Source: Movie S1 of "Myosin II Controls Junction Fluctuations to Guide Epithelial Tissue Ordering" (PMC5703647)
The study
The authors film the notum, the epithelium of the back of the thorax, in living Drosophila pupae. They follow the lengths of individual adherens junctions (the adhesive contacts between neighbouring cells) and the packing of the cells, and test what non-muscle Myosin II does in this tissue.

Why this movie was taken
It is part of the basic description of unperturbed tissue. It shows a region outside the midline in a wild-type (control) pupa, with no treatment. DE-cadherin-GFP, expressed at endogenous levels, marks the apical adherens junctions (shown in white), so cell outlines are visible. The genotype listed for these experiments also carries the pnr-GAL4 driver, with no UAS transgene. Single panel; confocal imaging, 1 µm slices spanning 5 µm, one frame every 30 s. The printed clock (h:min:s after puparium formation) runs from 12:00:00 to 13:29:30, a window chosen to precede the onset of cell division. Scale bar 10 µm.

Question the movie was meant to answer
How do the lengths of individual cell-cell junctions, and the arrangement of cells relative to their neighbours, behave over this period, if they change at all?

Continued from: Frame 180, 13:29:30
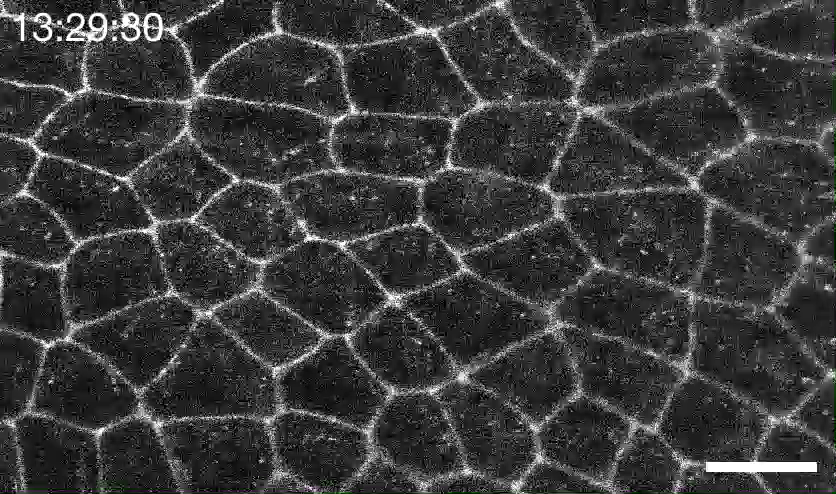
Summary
The notum's epithelial cells hold together through a continuous belt of adherens junctions, traced by DE-cadherin-GFP. Each junction's length probably reflects a balance between Myosin II contraction and the resistance and pull of neighbouring cells, though the movie measures neither. Up to about 12:07 the junctions barely change beyond measurement noise. From 12:11 several micrometre-long links close to near-points, while contacts a few cells apart lengthen. From about 12:25 new contacts open at right angles to collapsed ones: two at corners of one upper-left cell, then others among the lower-left and larger cells by 12:42:30. Among four lower-left cells a contact opens to nearly 2 µm, collapses by 12:41:30, and is replaced by a perpendicular one that reaches 2 µm by the end. Two exchanges reverse, at about 13:01 and 13:06. A hooked junction straightens by 12:14:30 and hooks again by 12:29:30. No mitotic rounding is seen. Passing defocus, not DE-cadherin loss, explains most of the dimming.

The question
Individual junction lengths fluctuate in both directions, locally and without a common trend. For example, the short top edge of a cell left of centre is about 4 µm long at 12:00:00, 2.4 µm at 13:01:30 and 3.6 µm at 13:29:30. The arrangement also changes: of 116 contacts I could follow from the start, about 106 remain at the end. About six T1s persist to the end, four of them clear beyond doubt, and two others open for about 35 minutes and then revert. Contacts under about half a micrometre cannot be assigned reliably, so brief exchanges are undercounted. The contact that opened by 13:01:30 is regrowth, since the same two cells already touched on that axis. Whether exchange orders the packing, and what Myosin II does, need longer imaging and perturbation.

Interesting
1. Near-four-way vertices resolve at very different speeds: three to four minutes among the lower-left cells, but more than 20 minutes at the small polygonal cell. In other Drosophila tissues such vertices can last 15-40 minutes, and often restore the old junction (PMC11500814). I am fairly sure of the two durations, unsure of the cause. Tagged Myosin II with a tricellular-junction marker would show whether contraction around the vertex sets the delay.

2. Collapse looks faster than growth within one exchange. At the small polygonal cell the old contact goes from about 1.3 µm to a point in some six minutes, whereas the new one takes roughly 20 minutes to grow from half a micrometre to 1.4 µm. Among the lower-left cells collapse from nearly 2 µm takes about ten minutes and growth to 2 µm about 45. Confidence is moderate, since these are chosen examples. Speeds from all tracked junctions, with Myosin II activity raised or lowered, would test whether it speeds collapse or resists growth.

3. Junctions bow, hook and straighten reversibly (12:11:30 to 12:29:30), and two sides of one cell straighten together by 13:20:00. This could reflect pulses of line tension, or changing pressure differences between cells. I am fairly sure of the hook's reversal, unsure of its cause. Laser ablation of bowed and straight junctions could separate these.

